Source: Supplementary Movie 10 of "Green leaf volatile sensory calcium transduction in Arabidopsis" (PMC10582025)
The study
The authors expose living Arabidopsis plants to volatiles from damaged plants, or to single purified volatiles, and image cytosolic calcium in the leaves with the sensor GCaMP3.

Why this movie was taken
It is one of a set of four in which GCaMP3 is driven by different tissue-specific promoters (guard cell, mesophyll, vasculature, epidermis). Here the promoter is SULTR2;2, used for vasculature cells. Green is GCaMP3 fluorescence, brighter when cytosolic calcium rises. Single panel, whole-leaf view of leaf 1 of a roughly two-week-old plant. Z-3-hexenal (Z-3-HAL), a green leaf volatile, evaporates from 10 µl of solution in DMSO (probably the 3.0 M stock) in a cut plastic tube 5 mm from the leaf tip; the rounded object at the right edge is probably this tube, but it is not labelled. The paper measures tip, mid and base regions of the leaf. The printed clock runs from 0 to 1206 s; 0 s is probably when the solution was applied. No scale bar is visible in the frames supplied.

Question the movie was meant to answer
Does calcium in vasculature cells change during Z-3-HAL exposure, and if so when and where in the leaf?

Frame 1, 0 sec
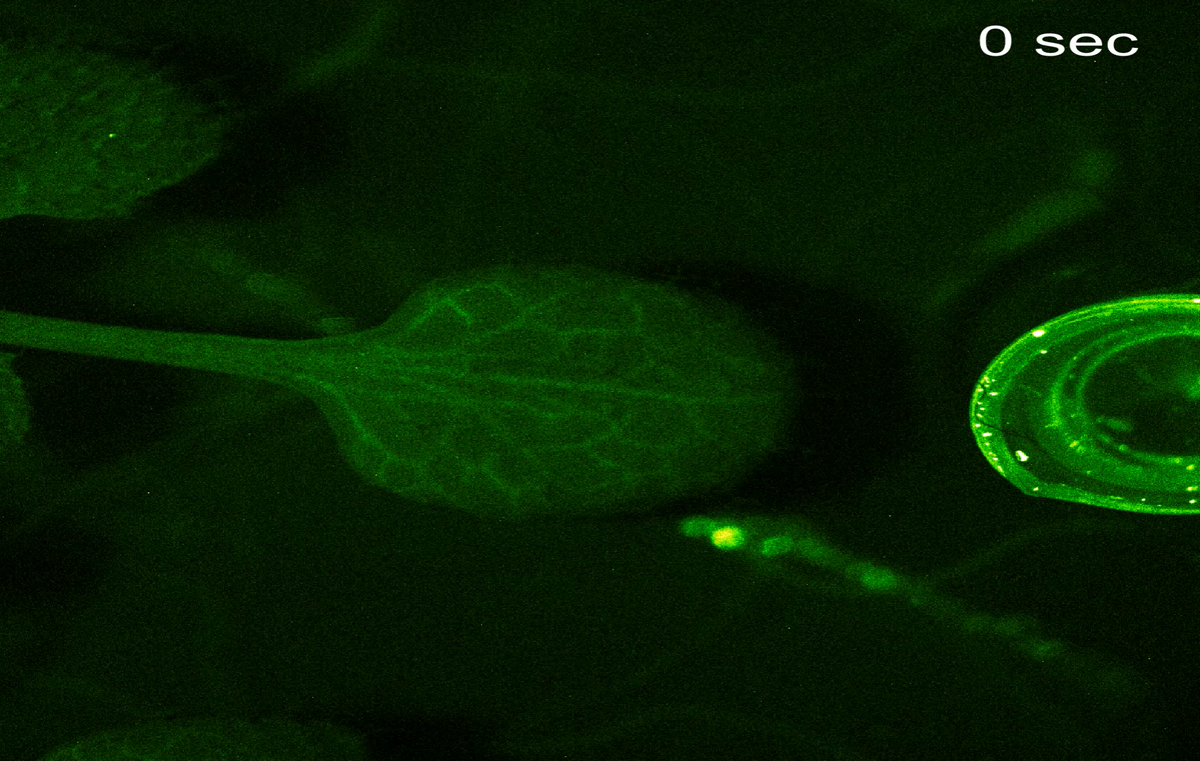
Leaf 1 is at rest, and its vasculature cells hold cytosolic calcium low enough that GCaMP3 only faintly outlines the veins. The sensor joins a modified GFP to calmodulin and a calmodulin-binding peptide, so calcium binding brightens it. A dim midrib runs from the petiole toward the tip, with looping lateral veins, and no vein segment stands out as a local calcium burst. Slightly brighter stretches near the base could reflect more sensor or thicker tissue as easily as higher calcium. The glow between veins is probably autofluorescence or scattered light, as SULTR2;2 is known from other work to be active in leaf bundle sheath cells, which wrap the veins.

Veins carry water, sugars and, in other studies, long-distance wound signals. Here the cue is airborne: damaged leaves make Z-3-HAL from membrane lipids, and the vapour should reach the tip first, entering probably through stomata and crossing air spaces and mesophyll before the bundle sheath. The experiment therefore asks whether these deep-lying cells raise calcium, how late, and whether tip precedes base. If plasma-membrane channels or internal stores release calcium into their cytosol, the vein network should brighten. The bright beaded strand beside the leaf is unidentified and lies outside the blade, so I do not count it as a response.

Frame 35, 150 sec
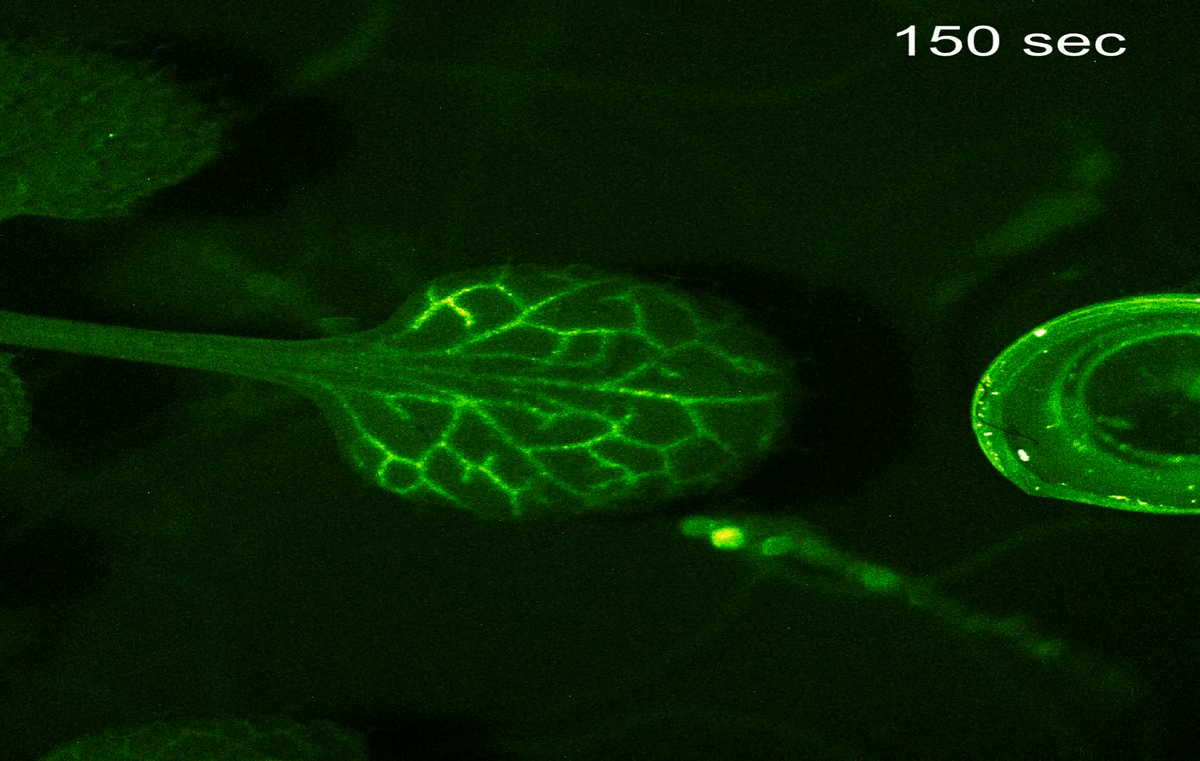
The vasculature cells raise cytosolic calcium in a wave that starts near the tip and reaches the basal side veins about a minute later. GCaMP3 stays near rest until about 40 s; the finest tip veins are half-risen by about 57 s, other distal veins by 75-93 s, mid-leaf loops by 93-106 s and basal marginal loops by about 115 s. The wave has a crest: most distal veins peak by about 125 s and are falling by 150 s, just as the basal loops peak, so each region begins to clear calcium soon after it responds. Neighbouring leaves hardly change before about 125 s, so the illumination did not simply change.

The proximal midrib and petiole remain weak although basal side veins are bright. A signal conducted down the midrib fits this poorly; vapour spreading over the blade, entering locally and reaching fine veins first fits better. Relay through marginal loops or from mesophyll remains possible, and thick tissue may mute the midrib. The early lag probably covers evaporation, entry and signalling before calcium channels open; the movie does not identify those channels.

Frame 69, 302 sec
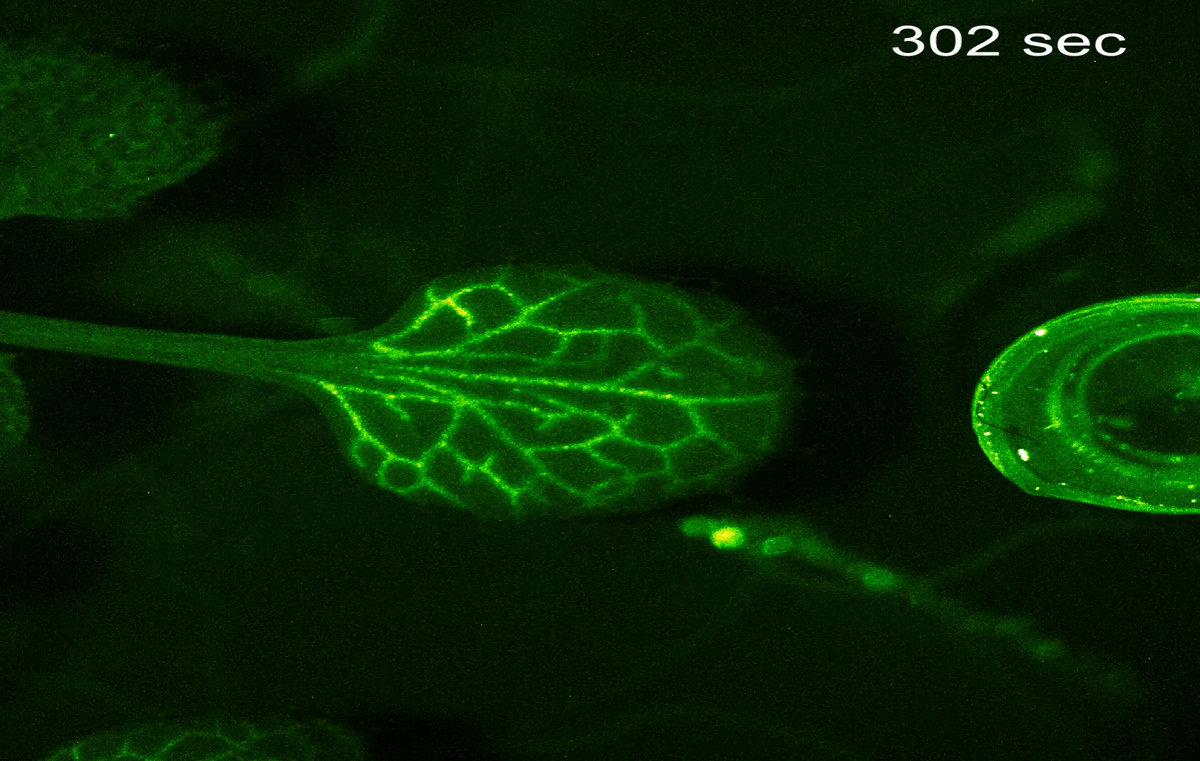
The vasculature cells finish a first calcium pulse, partly recover, then start a second rise while the response enters the large basal veins. After peaking, the finest tip veins lose nearly half of their GCaMP3 gain and most other side veins lose about 15-30%, with the low point mostly near 180-220 s distally and 230-240 s in basal loops. Pumps and exchangers therefore briefly outpace calcium entry or release, in the same tip-to-base order as the rise. By 302 s most side veins are back near or above their first peak, so entry or release has regained the lead, perhaps because more vapour has arrived.

The large basal veins reach much of their response by 180-220 s, but the proximal midrib starts only near 225 s and is still climbing at 302 s. Thicker tissue may delay vapour entry, or calcium signals may pass inward from smaller veins.

Two neighbouring leaves also respond. One shows its vein network rising from about 150 s and levelling by about 245 s; the other brightens at the end nearest leaf 1 while its base barely changes. Leaf 1's petiole stays dim. Drifting vapour explains this more simply than vascular relay, though a signal invisible to this sensor remains possible.

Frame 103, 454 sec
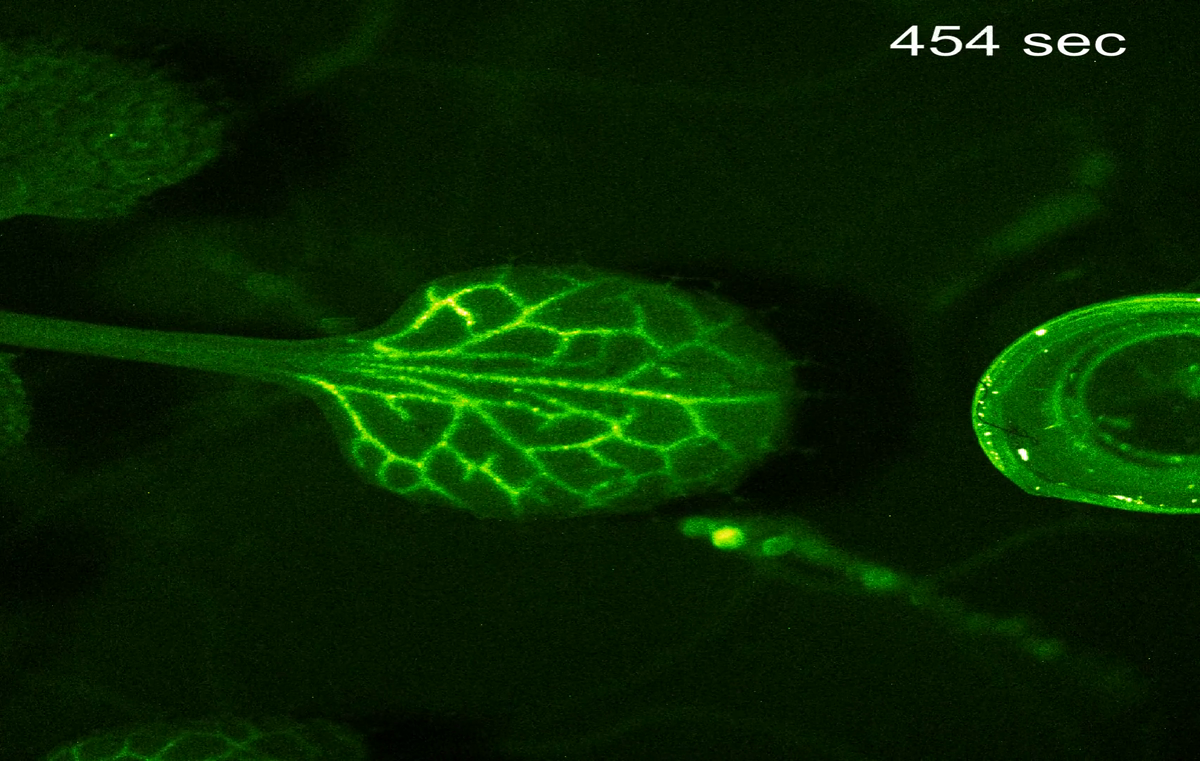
The vasculature cells raise cytosolic calcium further, in a slow second phase rather than a travelling wave. From 302 to 454 s the mid-leaf and basal loops climb in GCaMP3 from about their first-peak gain to roughly 1.2-1.8 times it, all rising together with no clear front. Calcium entry or release must exceed removal for minutes, probably because vapour keeps arriving; pumps slowed by the aldehyde would look similar. The large vein where blade meets petiole makes most of its rise now, from about a quarter to about 70% of its eventual gain, so the last part of the blade responds only in this interval.

The tissue between veins also gains a diffuse glow. Distal areoles (the patches enclosed by veins) have been brightening since about 250 s and gain a further 25% or so here, against about 7% in a basal areole ringed by bright veins. This may be weak sensor expression outside the vasculature, light scattered from the brightening veins, or rising autofluorescence in the most exposed cells, perhaps stressed by this reactive aldehyde, so I would not call it mesophyll calcium. The petiole beyond the junction stays dim, giving no clear sign of the rise leaving the blade.

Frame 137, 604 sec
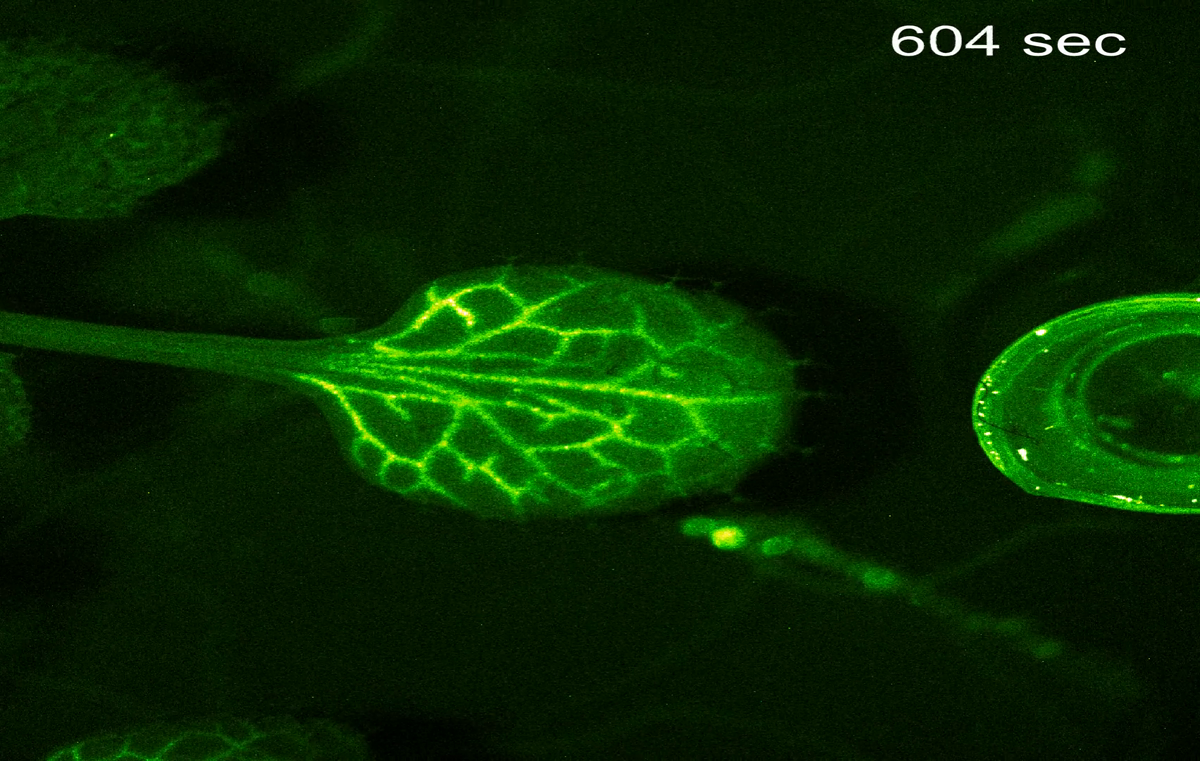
The vasculature cells continue their slow second calcium rise, now decelerating toward a plateau. From 454 to 604 s GCaMP3 gains another 5-15% in most mid-leaf and basal veins, and the vein at the petiole junction nearly completes its response, while no new wave crosses the blade. In other studies, calcium signals after a brief stimulus often decay within minutes, so this continued climb probably reflects continued Z-3-HAL supply or impaired calcium removal.

The glow between the veins strengthens at the same time and distal veins stand out less. Light scattered from veins explains this poorly: the basal areole ringed by bright, still-rising veins gains only about 7%, whereas distal areoles beside dimmer veins gain 20-25%. Weak sensor expression in surrounding cells, or autofluorescence from cells stressed by the reactive aldehyde, remains possible. The tip bias fits the highest vapour dose, but this movie cannot separate the two. Branched trichomes at the distal margin become plainer as well, so the change includes epidermal hairs. The petiole still shows no clear rise.

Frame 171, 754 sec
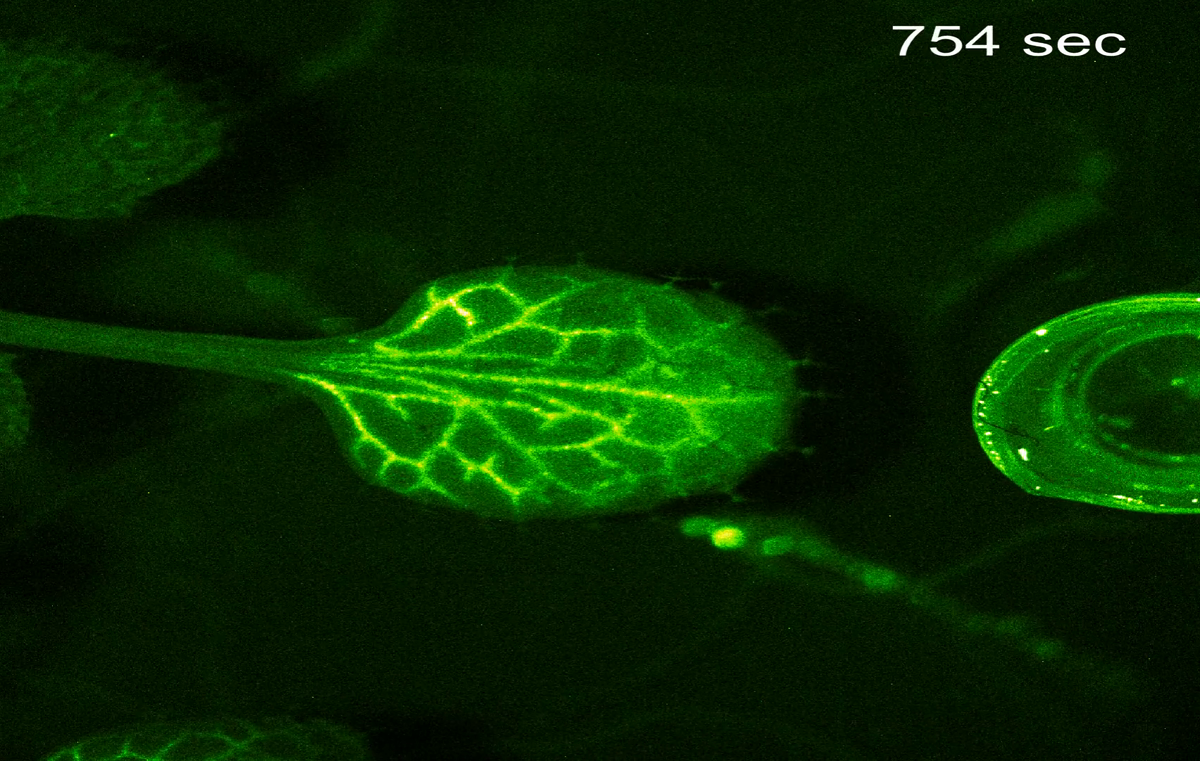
The vasculature cells now level off, with basal and mid-leaf GCaMP3 gaining only a few percent in most veins from 604 to 754 s and neither a new wave nor a return to rest. Calcium entry or release and removal have come close to balance at a level well above the first pulse. The petiole remains comparatively dim.

A second, slower process continues in the tissue around the veins. Its glow had gained 30% in distal areoles by about 360-410 s, in mid-leaf areoles by 510-540 s and on one flank of the base by about 550-575 s, and it still strengthens fastest beside the distal midrib, so distal veins are losing contrast more than signal. The basal areole inside a ring of very bright veins gains only about 9% in this interval, against about 26% beside the distal midrib, which argues strongly against scattered vein light. The glow has taken minutes to spread where the first vein wave crossed the blade in about one, so it probably tracks accumulated aldehyde dose rather than the same rapid signal.

Damage-related autofluorescence fits that pace, as would leaky membranes flooding the air spaces and changing the tissue's optics. Slow calcium rise in weakly expressing mesophyll remains possible; a sensor-free leaf would separate these.

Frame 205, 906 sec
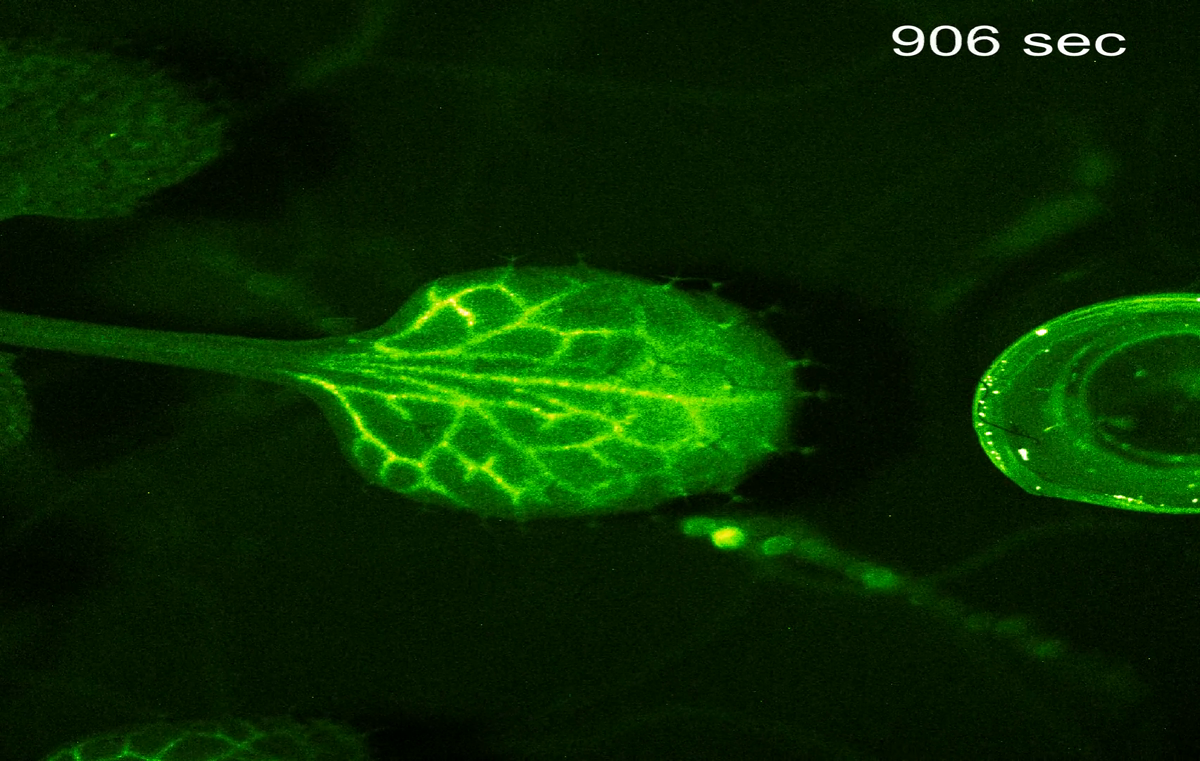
The vasculature cells hold cytosolic calcium on the plateau they reached near 600 s. GCaMP3 in the basal and mid-leaf veins changes by only a few percent from 754 to 906 s, the basal loops pass a shallow maximum near 830 s, and neither a new wave nor a clear return to rest appears.

The tissue around the distal veins keeps changing without a distinct step. Its glow strengthens gradually through 906 s and is now strongest in areoles flanking the distal midrib, where fine veins nearly merge with their surroundings. The outer distal margin is dimmer, so vapour dose alone does not set the pattern; thicker central tissue, with more mesophyll cells contributing, probably matters too. Basal areoles gain more slowly, and those of the neighbouring leaf whose veins responded hardly change, which suggests that vein calcium can rise without much of this second change.

A slow, cumulative effect of the reactive aldehyde on cells near the source still fits best, but autofluorescence, altered tissue optics and weak sensor expression outside the veins remain unresolved. The petiole shows no clear rise.

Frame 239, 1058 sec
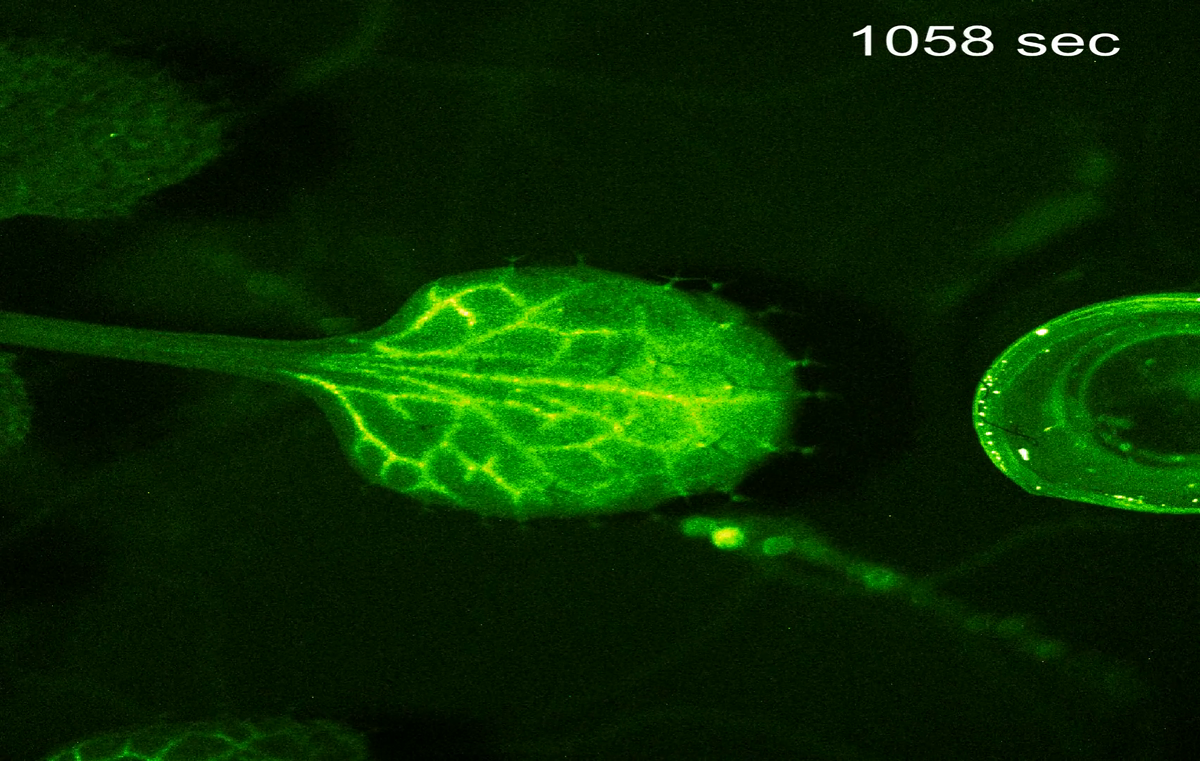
The vasculature cells keep cytosolic calcium well above rest, but the plateau is starting to sag at the base. From 906 to 1058 s the marginal loops on one flank of the base lose about 3% of their GCaMP3 gain, the opposite loops about 2%, while the midrib holds and no new wave appears. This small decline would mean that pumps and exchangers are beginning to outpace calcium entry or release, perhaps as the vapour supply weakens; sensor bleaching could look similar.

The tissue around the distal veins moves the opposite way. Its glow keeps strengthening beside the distal midrib, where side veins are now hard to pick out, and also grows in mid-leaf and basal areoles. That divergence further separates this slow change from vein calcium, and with the steady beaded strand beside the leaf it argues against an illumination shift. It does not rule out bleaching of the sensor, because the glow need not come from GCaMP3. It still fits accumulating aldehyde effects on cells nearest the source, although delayed calcium in weakly expressing mesophyll is not excluded. The petiole shows no clear rise.

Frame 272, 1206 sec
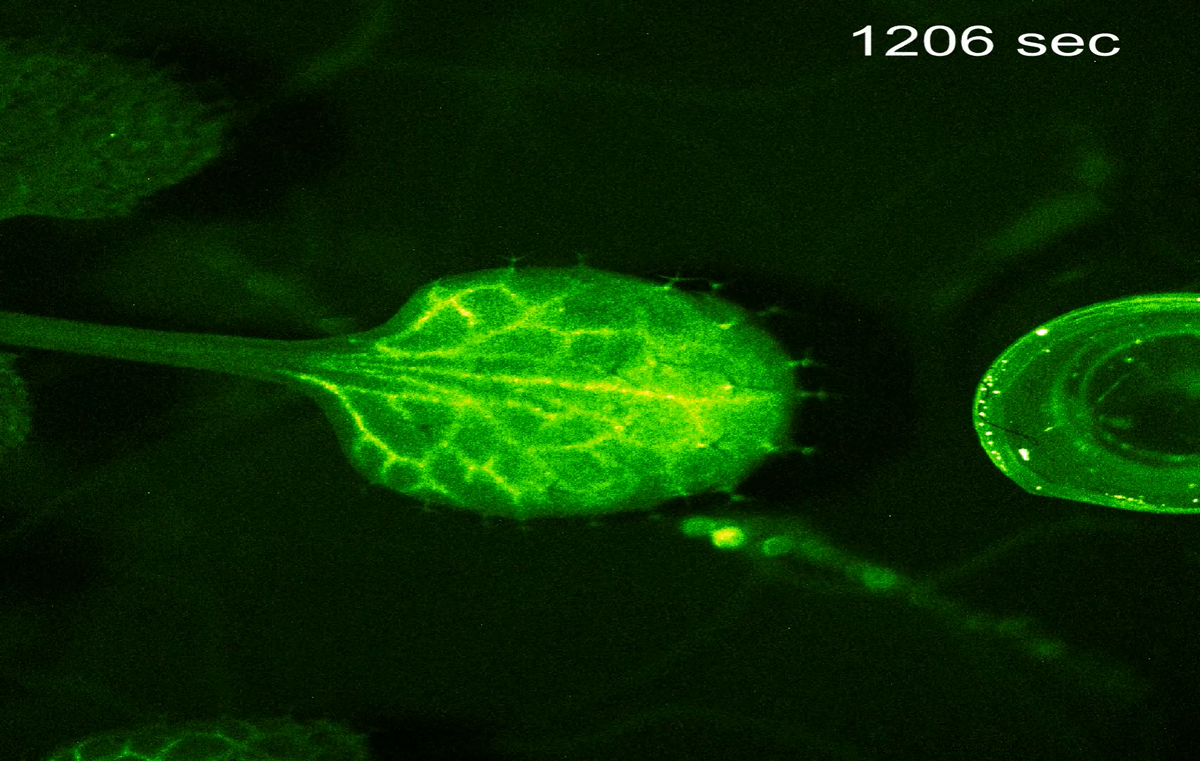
The vasculature cells finish the recording with cytosolic calcium still well above rest, so about 20 minutes was not long enough for recovery. The basal sag continues and is now clearer: GCaMP3 in the marginal loops and the petiole-junction vein ends 9-15% below its maximum gain, much of it lost since 1058 s. Slow calcium clearance and sensor bleaching could each do this, and the movie does not separate them.

The tissue flanking the distal midrib glows more, blurring side veins further; distal areoles end at about four times their resting signal and a basal areole ringed by veins at under two. Cumulative aldehyde effects remain my preferred guess, but without a sensor-free leaf this glow should not be counted as vascular calcium, and it would inflate a whole-region measurement at the tip.

The movie's answer is therefore yes: vascular calcium rises in a first pulse, from about 45-60 s in the finest tip veins to about 115-150 s in basal side loops, dips near 180-240 s, then climbs higher until about 600 s and persists. The proximal midrib and petiole-junction vein join late, after about 225 s. That order fits spreading vapour, though relay from mesophyll or between veins is not excluded. The petiole itself shows no clear rise.

